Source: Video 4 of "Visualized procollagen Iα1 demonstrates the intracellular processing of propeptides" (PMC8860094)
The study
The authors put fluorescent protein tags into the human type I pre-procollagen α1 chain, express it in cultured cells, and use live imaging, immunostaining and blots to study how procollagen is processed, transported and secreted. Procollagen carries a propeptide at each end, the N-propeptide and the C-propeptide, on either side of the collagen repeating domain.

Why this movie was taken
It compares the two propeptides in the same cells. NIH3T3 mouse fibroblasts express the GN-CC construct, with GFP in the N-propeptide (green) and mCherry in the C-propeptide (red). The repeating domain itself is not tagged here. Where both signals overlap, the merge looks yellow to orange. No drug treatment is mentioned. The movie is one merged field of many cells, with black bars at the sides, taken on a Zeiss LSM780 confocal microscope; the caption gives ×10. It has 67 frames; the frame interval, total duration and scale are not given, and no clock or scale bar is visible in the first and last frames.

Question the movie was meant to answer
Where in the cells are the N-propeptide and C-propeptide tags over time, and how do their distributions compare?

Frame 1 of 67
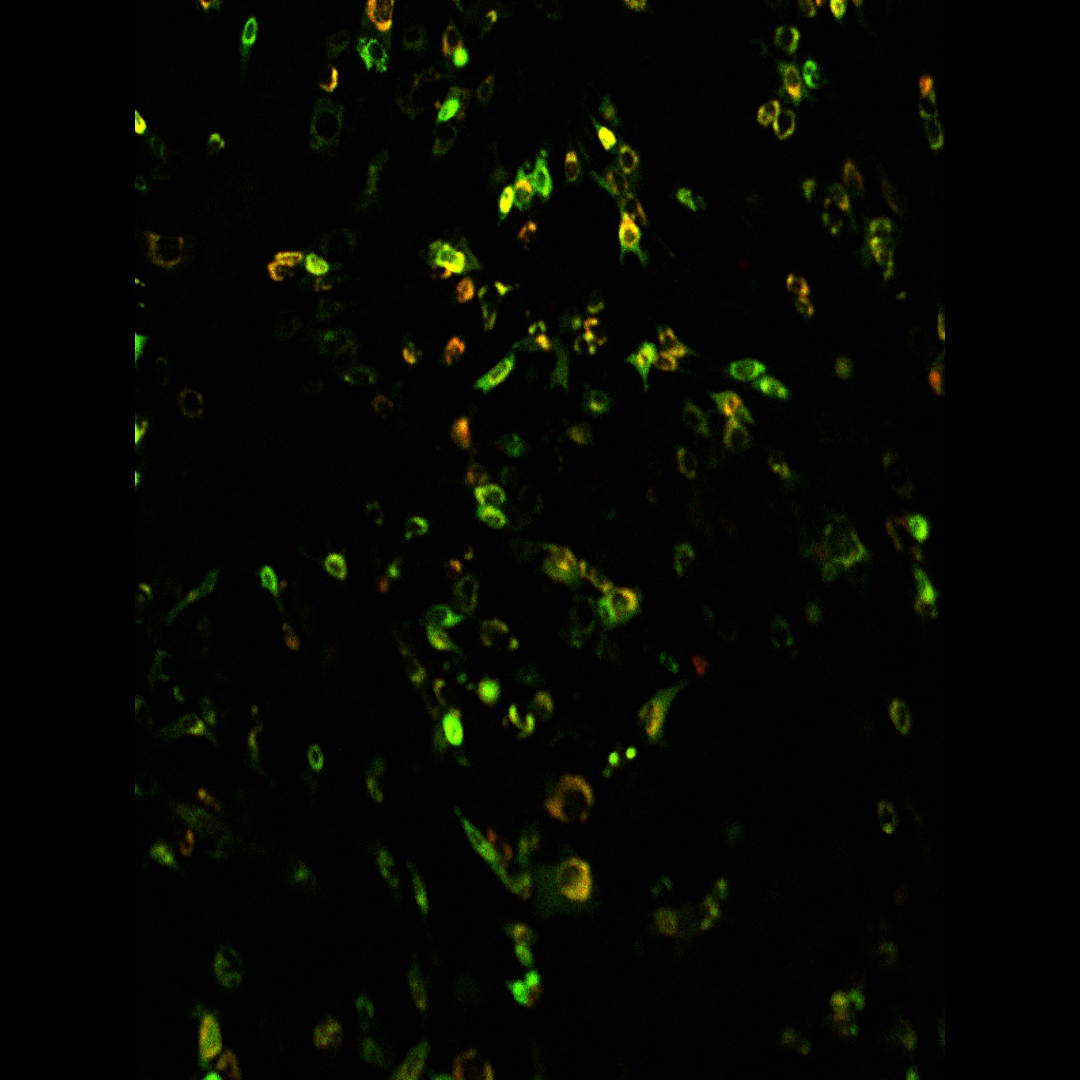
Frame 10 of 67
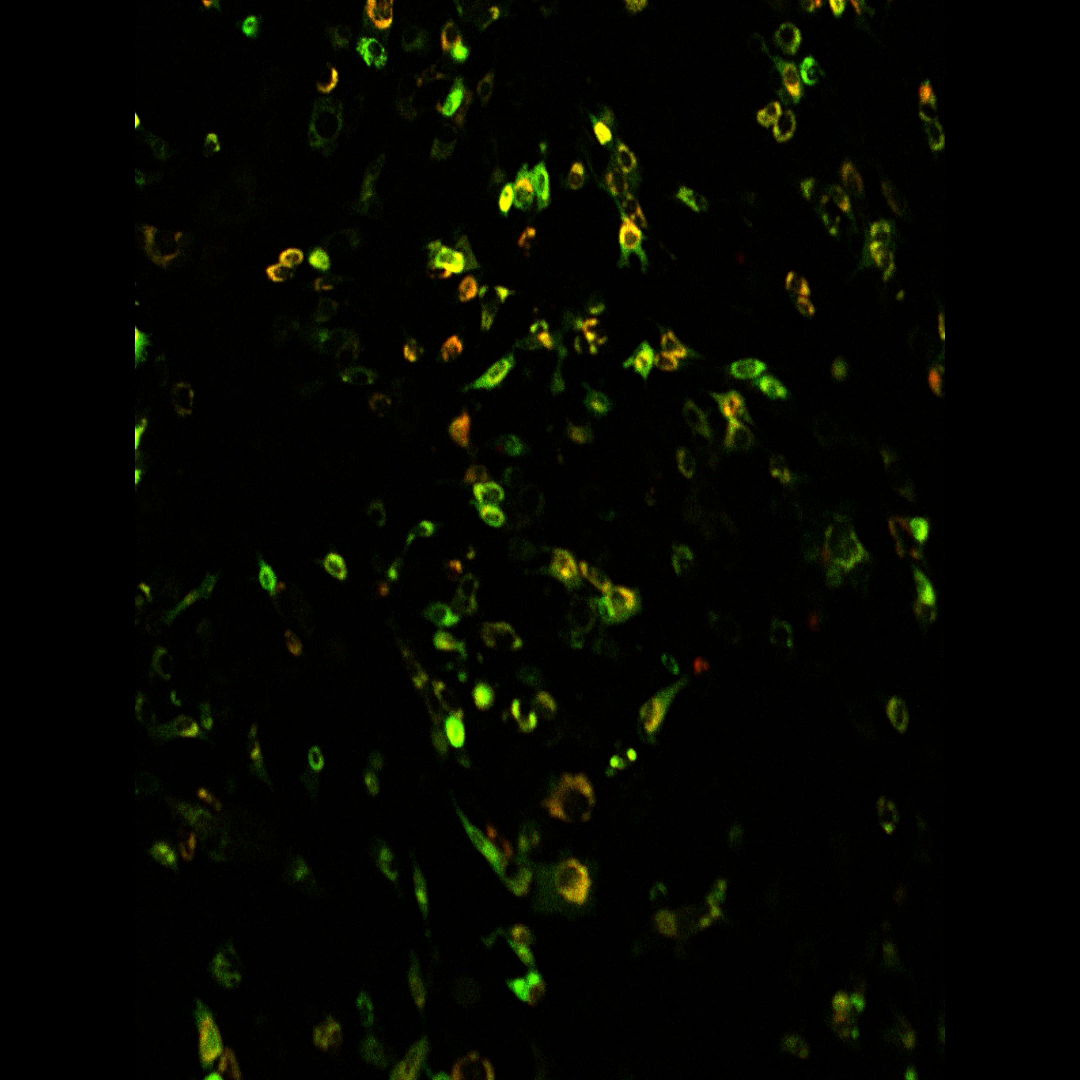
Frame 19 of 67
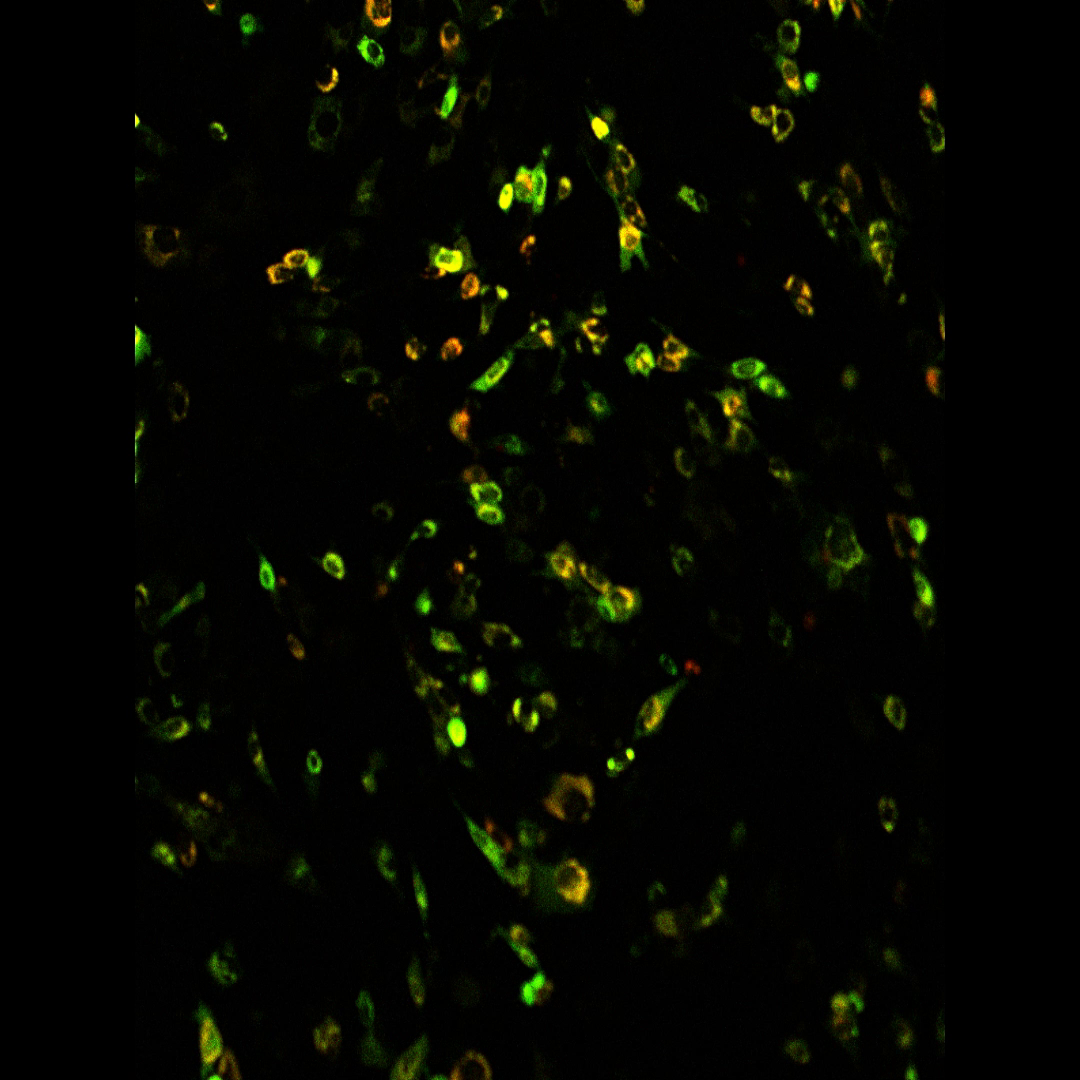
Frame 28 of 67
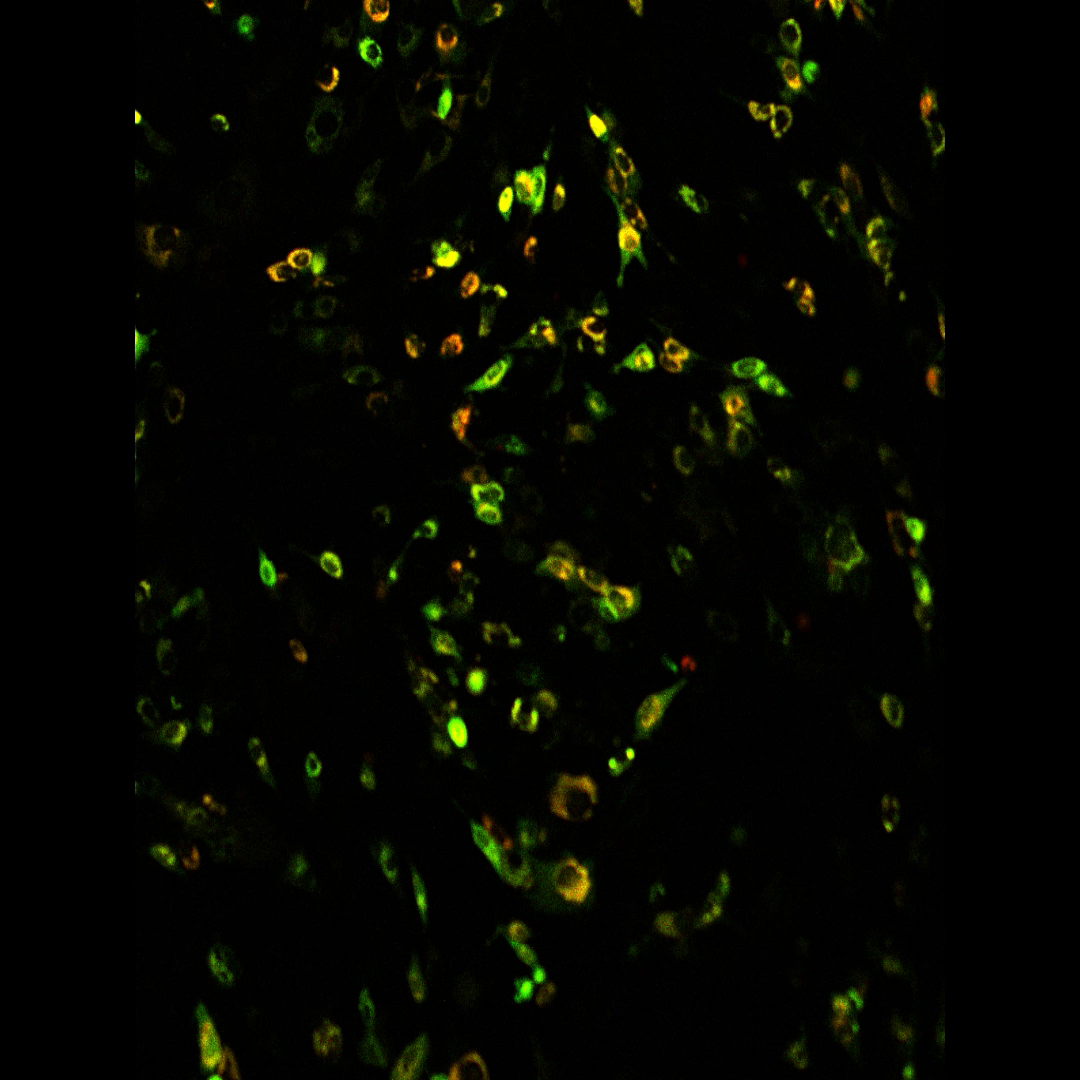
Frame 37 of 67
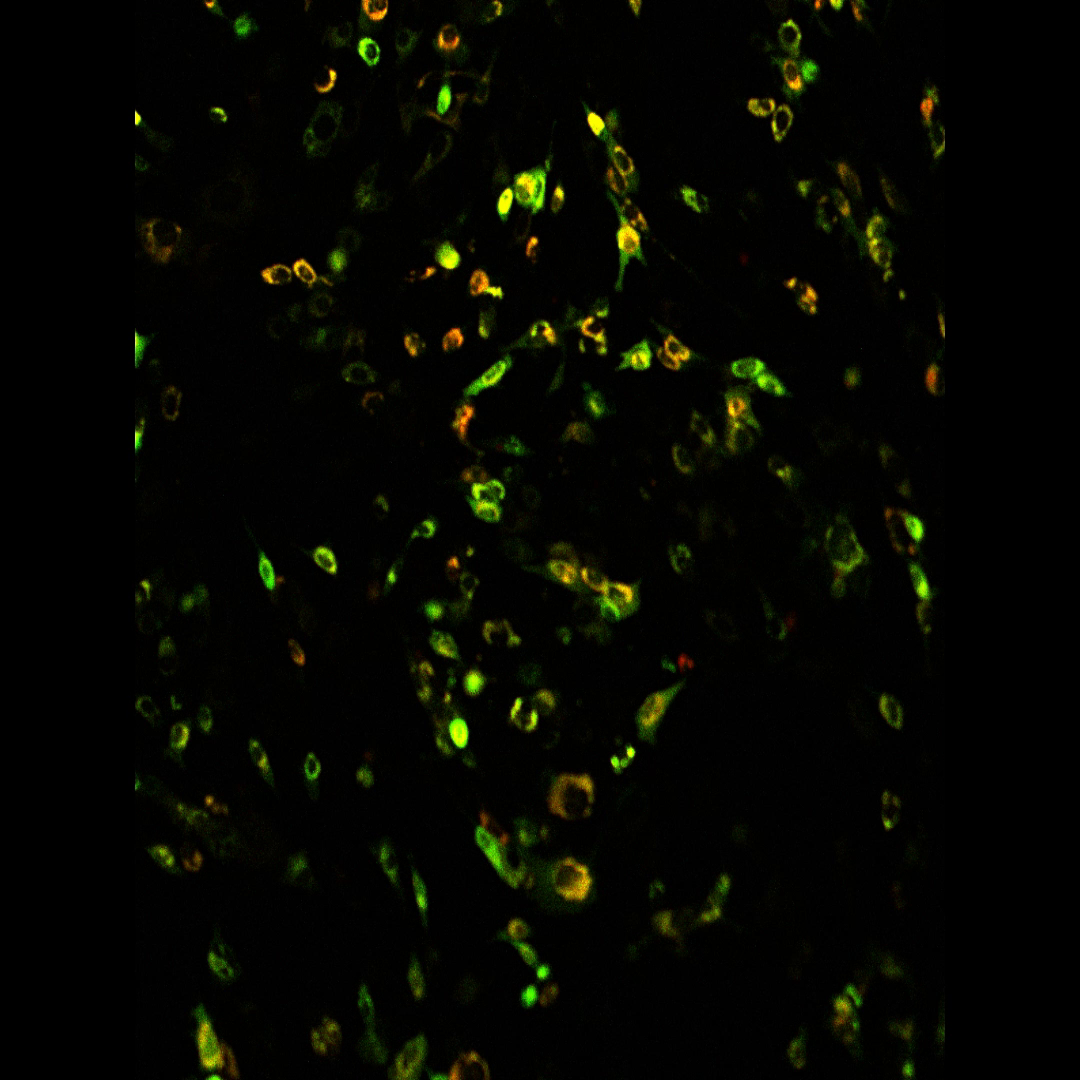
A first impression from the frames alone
N-propeptide tag occupies outer cytoplasm and processes while C-propeptide tag stays perinuclear, as a stable arrangement. Seen: the large spread cell keeps a C-propeptide-rich ring with N-propeptide tag beyond it throughout. The notes measured a roughly threefold lower C-to-N ratio in its outer cytoplasm, and new extensions elsewhere are also N-dominant. Established: intact procollagen should carry both propeptides together. Inference: the propeptides may be separated before secretion and sorted differently, with the C-propeptide held near the ER/Golgi. mCherry maturation, clipping of tags and detection limits remain alternatives, and the companion construct also shows a GFP-dominant process.

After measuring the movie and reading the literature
Collagen's two end-tags part ways inside cells
In many, but not all, extensions of these mouse fibroblasts, the tag on the front end of a collagen precursor outweighs the tag on its back end, which stays mostly around the nucleus; the source paper already reports and measures this, in what appears to be one of the cells in this movie.

No fluorophore swap, untagged-propeptide staining or uncuttable GN-CC imaging was found, so the cause is untested in this movie. What is seen is a colour difference.

Type I procollagen is made with a propeptide at each end. Here GFP marks the N-propeptide and mCherry the C-propeptide, so red-poor green regions have lost, or never showed, the C-terminal tag.

In the large spread cell the ring around the nucleus has a red/green ratio of 1.12-1.21 and the outer cytoplasm 0.46-0.53, at 11 of 11 time points: 2.3- to 2.5-fold, not three. A dim region over its nucleus, of similar green brightness, reads 0.93-1.00, so a display threshold does not explain this cell. In the upper-centre cell the body is 0.91-1.01, with some saturation, and the process 0.36-0.43 at 8 of 8 time points. Across the field, 19-23 of 25-31 protrusions per time point are greener than their own core and 11-19 clearly so, while 6-8 are equal or redder. Whole objects show it less: 13-21%. The arrangement is stable in the 2 cells followed and common, but not universal, in protrusions.

The comparison movies carry another construct, Gr-CC. Green edges occur in 45-55% of 11 NIH3T3 objects and 0 of 12 CFSC-5H objects. The thin-protrusion version is weaker, 2 of 7 in NIH3T3 at best and only 1-4 protrusions in CFSC-5H. Same tags with a different outcome argues against pure GFP bias, but cell type and settings differ. The paper's blots supply the molecular support: mCherry fragments and a faint ~40 kD GFP band in GN-CC lysate, a clear GFP band in GN-CC medium, and, as reported, neither fragment in CFSC-5H. Lysosomal mCherry is also shown. I favour C-propeptide loss near the nucleus with outward travel of N-terminal-tagged material, at about 60%. Sorting of two free propeptides is not shown, because green material may be N-propeptide still on collagen.

The finding is already in the source paper. The text describes it for this movie and Fig S10 plots ratios of 0.33-0.43 in pseudopodia and 0.96 by the nucleus, in what appears to be my upper-centre cell. A reviewer doubted it, and the authors answered with that single cell. Independent giantin work also reports intracellular N-propeptide cleavage. Only the counts, persistence and brightness check are added. Low interest.

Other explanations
1. GFP matures faster or is easier to detect than mCherry, so newer or thinner material looks green (about 20%). For: GFP can dominate in NIH3T3 whichever of two sites carries it, and mCherry always marks the C-propeptide, so no construct separates tag from end. Against: balanced CFSC-5H, 0 of 12, and the balanced region over the nucleus, 1 cell. Cell type, settings and background differ between movies; not excluded.
2. Clipped tags: lysosome-held mCherry near the nucleus or a spreading GFP fragment (about 15%). For: Fig S9, Gr-CC, 21.1% of mCherry and 5.94% of GFP signal with lysosomes; small mCherry bands. Against free GFP: the region over the nucleus is not green-rich. Overlaps with the main explanation, since cut C-propeptide may end in lysosomes.
3. Display cut-off, saturation, blur or height in the cell (about 5% as sole cause). Saturation affects the upper cell body, not the large cell. The paper reports red at the cell top, so one plane may exaggerate the split.

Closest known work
PMC8860094 (source, opened): same construct, movie and conclusion, with one cell quantified. Left as new here: a time course in 2 cells, a brightness check in 1 cell, and counts over 25-31 protrusions showing the pattern is common but not universal. These are refinements, not a new finding.
PMC8103548 (opened in passages): GFP-tagged pro-alpha1(I); blots show N-propeptide cleaved inside the cell, dependent on giantin, with C-propeptide cleavage comparable in knockout. Same: intracellular N-propeptide processing. Differs: the passages read contain no two-ended live imaging and no perinuclear retention of C-propeptide.
Canty et al. 2004 and Humphries et al. 2008: not opened, cited in the source as suggesting intracellular processing. PMC10511052, PMC11930776, PMC7564849: search results only.

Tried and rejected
Display cut-off: rejected for the large cell only. Gross bleaching: rejected. Saturation: negligible in the large cell, real in the upper cell body. General rule over the whole field: not supported. Early connected-component test, frames 30-34: dim parts greener in 66% of the brightest objects, 47% and 27% in dimmer classes, which counts against a general rule. GFP always dominating edges: not in CFSC-5H, but only 1-4 protrusions qualified there. My earlier wording "strong in a minority of cells" rested on whole objects; protrusions give 35-66%, so I withdraw it. First cross-movie run included blank closing frames; rerun.

